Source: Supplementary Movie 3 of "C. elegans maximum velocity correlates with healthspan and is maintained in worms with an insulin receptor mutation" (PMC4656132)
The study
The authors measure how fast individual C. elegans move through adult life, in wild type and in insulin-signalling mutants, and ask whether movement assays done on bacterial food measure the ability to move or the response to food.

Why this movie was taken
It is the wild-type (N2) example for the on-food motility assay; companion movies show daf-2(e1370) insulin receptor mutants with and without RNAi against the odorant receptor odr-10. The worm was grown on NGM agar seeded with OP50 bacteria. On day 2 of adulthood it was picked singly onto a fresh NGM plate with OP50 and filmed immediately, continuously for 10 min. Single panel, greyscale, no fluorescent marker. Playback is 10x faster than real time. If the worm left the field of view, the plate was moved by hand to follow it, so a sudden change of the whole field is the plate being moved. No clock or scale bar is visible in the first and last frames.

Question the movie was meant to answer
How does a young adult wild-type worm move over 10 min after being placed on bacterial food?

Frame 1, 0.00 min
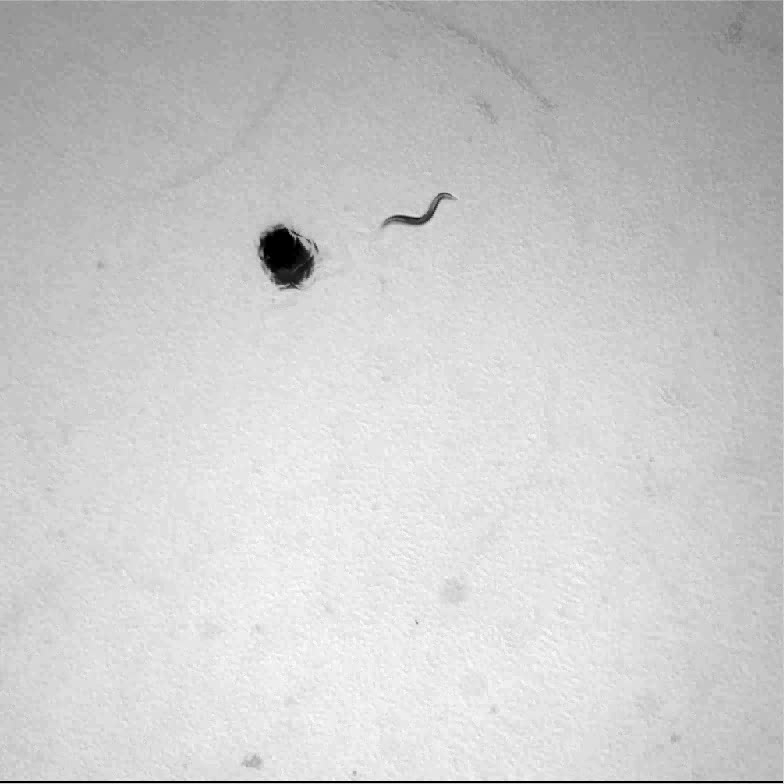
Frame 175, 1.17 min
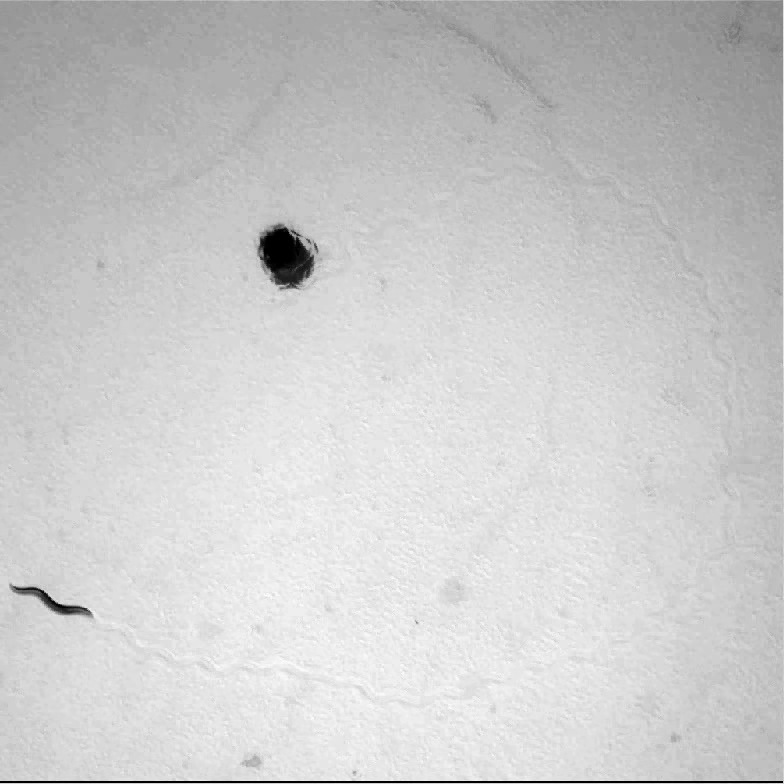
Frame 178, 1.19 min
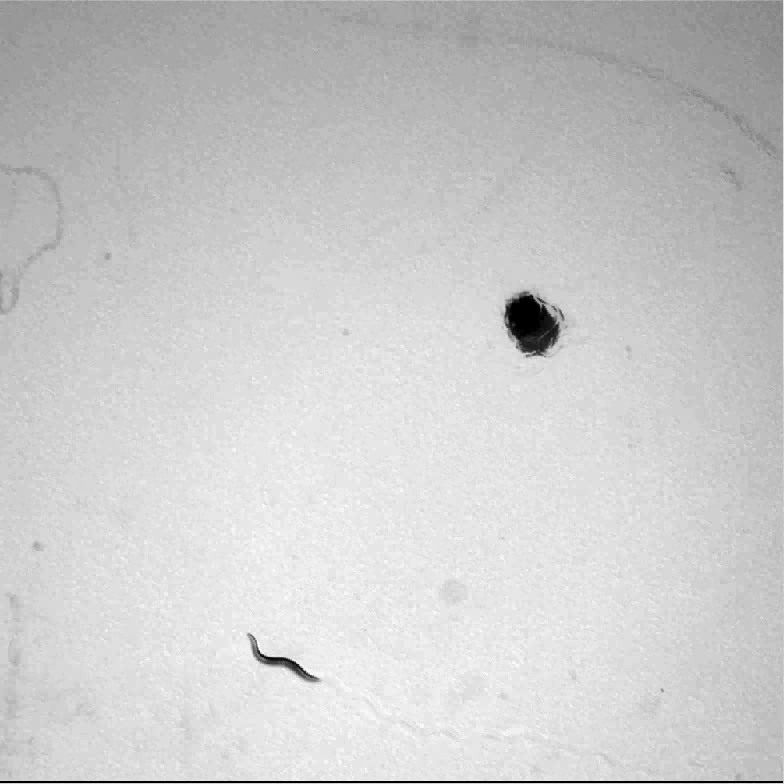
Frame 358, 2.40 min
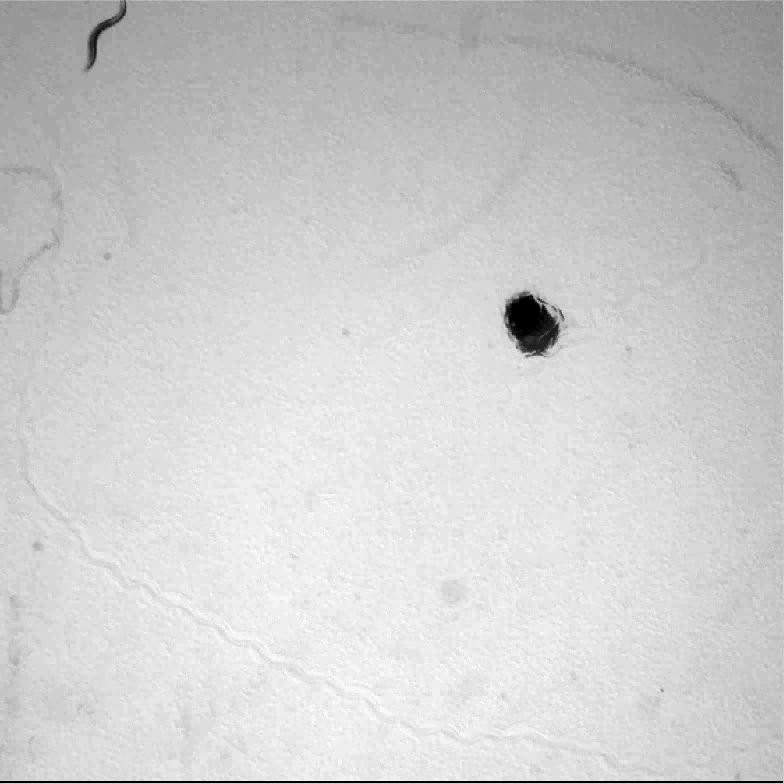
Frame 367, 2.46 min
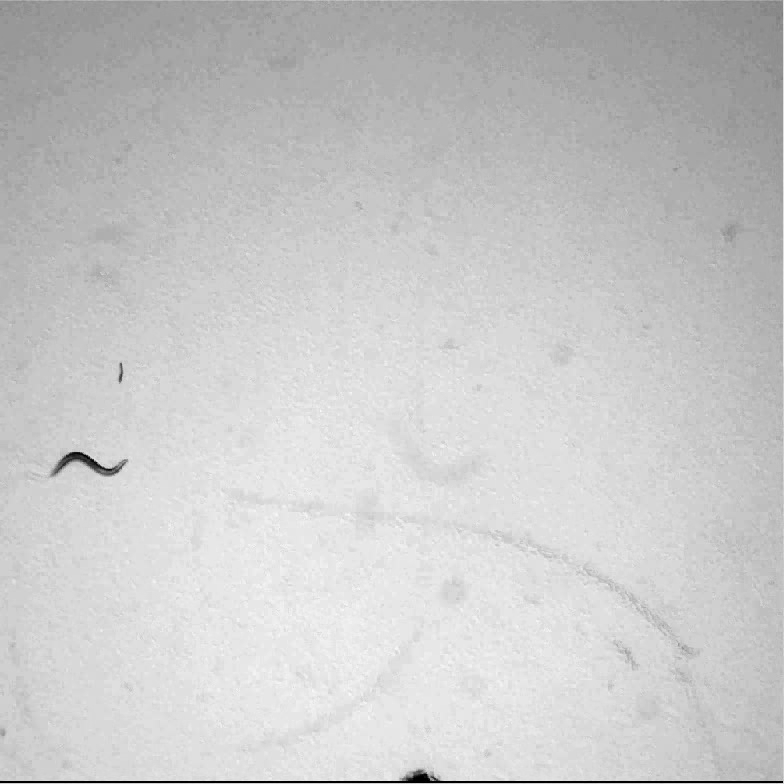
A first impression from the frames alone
The one-sided circling tightens: successive circuits get shorter in time and in path. The notes treat the bias as fluctuating about a steady tendency. In the contact sheets the worm heads in about the same direction near 0.1, 2.46, 4.65, 6.57, 8.4 and 9.7 min, so the circuits last roughly 2.4, 2.2, 1.9, 1.8 and 1.3 min. Pace is flat or slightly lower after the first minute, so turning per body length rises, and the last loop is clearly the smallest. The path winds inward; it does not spread out. Inference: the motor bias may strengthen as arousal from picking fades, or the worm may be shifting toward exploiting a local patch through curvature alone, with speed held. If so, a speed-only motility assay would miss a food response that is present in steering.

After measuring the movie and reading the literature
A circling worm's last loop was its smallest
One young worm on food crawled in one-way circles for ten minutes and its last circle was the smallest, but the change came mostly at about seven and a half minutes, not as a steady winding-in, and it is near what the worm's own unsteadiness could give.

The tests that the strong claim needs come first. Whether wild-type worms in general tighten their circles on food needs many worms and an off-food control; the paper offers one wild-type movie and no off-food one. Steady tightening could be tested, and it failed: turning per body length had no trend up to 7.4 min (p 0.91), and circuits shrank strictly in only 11 of 36 starting headings (14 of 36 by path).

What is seen is a day-2 worm that circled clockwise for ten minutes, turning that way on 98% of body-length steps and completing 5.3 turns, after plate moves were undone. Agar tracks and body-axis angle agree with the path. With the first reader's heading, circuits took 2.42, 2.17, 1.87, 1.87 and 1.27 min, so the times quoted are right. The last circuit is shortest from every starting heading (36 of 36, re-cuts of one path). Turning per body length about doubled near 7.5 min, from 15 to 29 degrees, and a step fits better than a line. The loops do not wind in on one centre.

The late change is near the edge of chance. Surrogates with the worm's own fluctuation give such a trend or step about 3 to 5% of the time, before allowing for a pattern picked by eye. Midline bend rises only weakly.

Of the two companions, one is testable. The odr-10(RNAi) daf-2 worm circles clockwise too, but its last circuit is shortest in time from none of 36 headings; it covers less path as it slows. The control daf-2 worm nearly stops.

The best reading, an inference, is a lasting turning bias that drifts in strength. Two rivals stay open. A shift towards local feeding fits slower stretches being more curved, also with time held (partial -0.40), though the companion shows this only weakly, and no graded rise is seen. Plate handling fits the step coming seconds after a large move, but only 3 of 6 moves were followed by unusual turning, all late. Cause, mechanism and body side are untested.

The paper plots only speed in this assay, and no steering was found in its text or supplement. The pairing of slow with curved movement on food is known (PMC2762077), as are lasting arcs (PMC2982830). What is left as new is the loop size over time in one worm.

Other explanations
1. Shift towards local feeding as arousal from picking fades (about 0.2). FOR: slower bins are more curved (rho -0.64; -0.40 with time held, 0 of 19 circular shifts more extreme; first differences -0.61, p 0.005), like the fast-straight and slow-curved clusters on OP50 of PMC2762077. Turning per second also rises (rho 0.54). AGAINST: no graded rise to 7.4 min; no dwelling and one backing; in the odr-10(RNAi) daf-2 worm the speed-curvature link is weak (partial -0.25, 4 of 18 shifts more extreme; first differences -0.10). NEEDED, NOT POSSIBLE HERE: many N2 worms, and an off-food control.
2. Plate handling or new ground (about 0.15). The step follows within seconds the 7.42 min plate move, the second largest of the movie. Turning in the next 30 s exceeded every time matched for prior turning in 3 of 6 moves (7.42, 8.18, 8.95 min), but the other 3 (1.18, 2.43, 2.86) were at or below most matched times; companion movie 1 of 4 above all matches, 1 of 4 below all. The three positive moves are all late, so move and lateness cannot be separated, and matches are few (9-58).
3. Tracking artefact (below 0.05): path heading, body axis and agar tracks agree.
4. Lawn border, own tracks or surface cues (not tested): border not identifiable; some loops overlie earlier tracks.

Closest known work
Nearest: PMC2762077 (opened, passages). N2 on OP50; fast low-curvature roaming and slow high-curvature dwelling. Same: on-food speed and curvature vary inversely. Differs: unsigned curvature, dwelling includes reversals. Left as new: only the signed loop size over the first 10 min in one worm.
PMC2982830 (opened, passages): orientational memory of two minutes or more and many arcs on agar plates; first 400 s dropped to avoid mechanical stimulation. Same: persistent arcs. Differs: no on-food time course after picking.
PMC3610905 (opened, passages): continuum of on-food states; 0-15 min differs from later; direction change in dwelling is almost all reversal, which speaks against dwelling here. No signed loops.
PMC3818405 (opened, passages): off-food paths directional over tens of minutes with convoluted local movement. Differs: off food, no loop trend found.
PMC12422737 (opened, passages): slowing on meeting patches; loop size not found.

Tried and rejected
Steady tightening: no slope before 7.4 min, strict shrinking in 11 of 36 headings. Inward spiral: centres move. Slowing as the whole cause: path per circuit falls and deg/s rises, curvature-time partial 0.45 with speed held. Repeat in odr-10(RNAi) daf-2: not found in time. Plate moves as a consistent trigger: 3 of 6 moves in the main movie, 1 of 4 in the companion. A few sharp bends as the whole cause: clipping above 40 deg/BL leaves slope 1.32. First tracker from frame 430 discarded, as it followed a speck. All ten searches used; none gave a closer match.

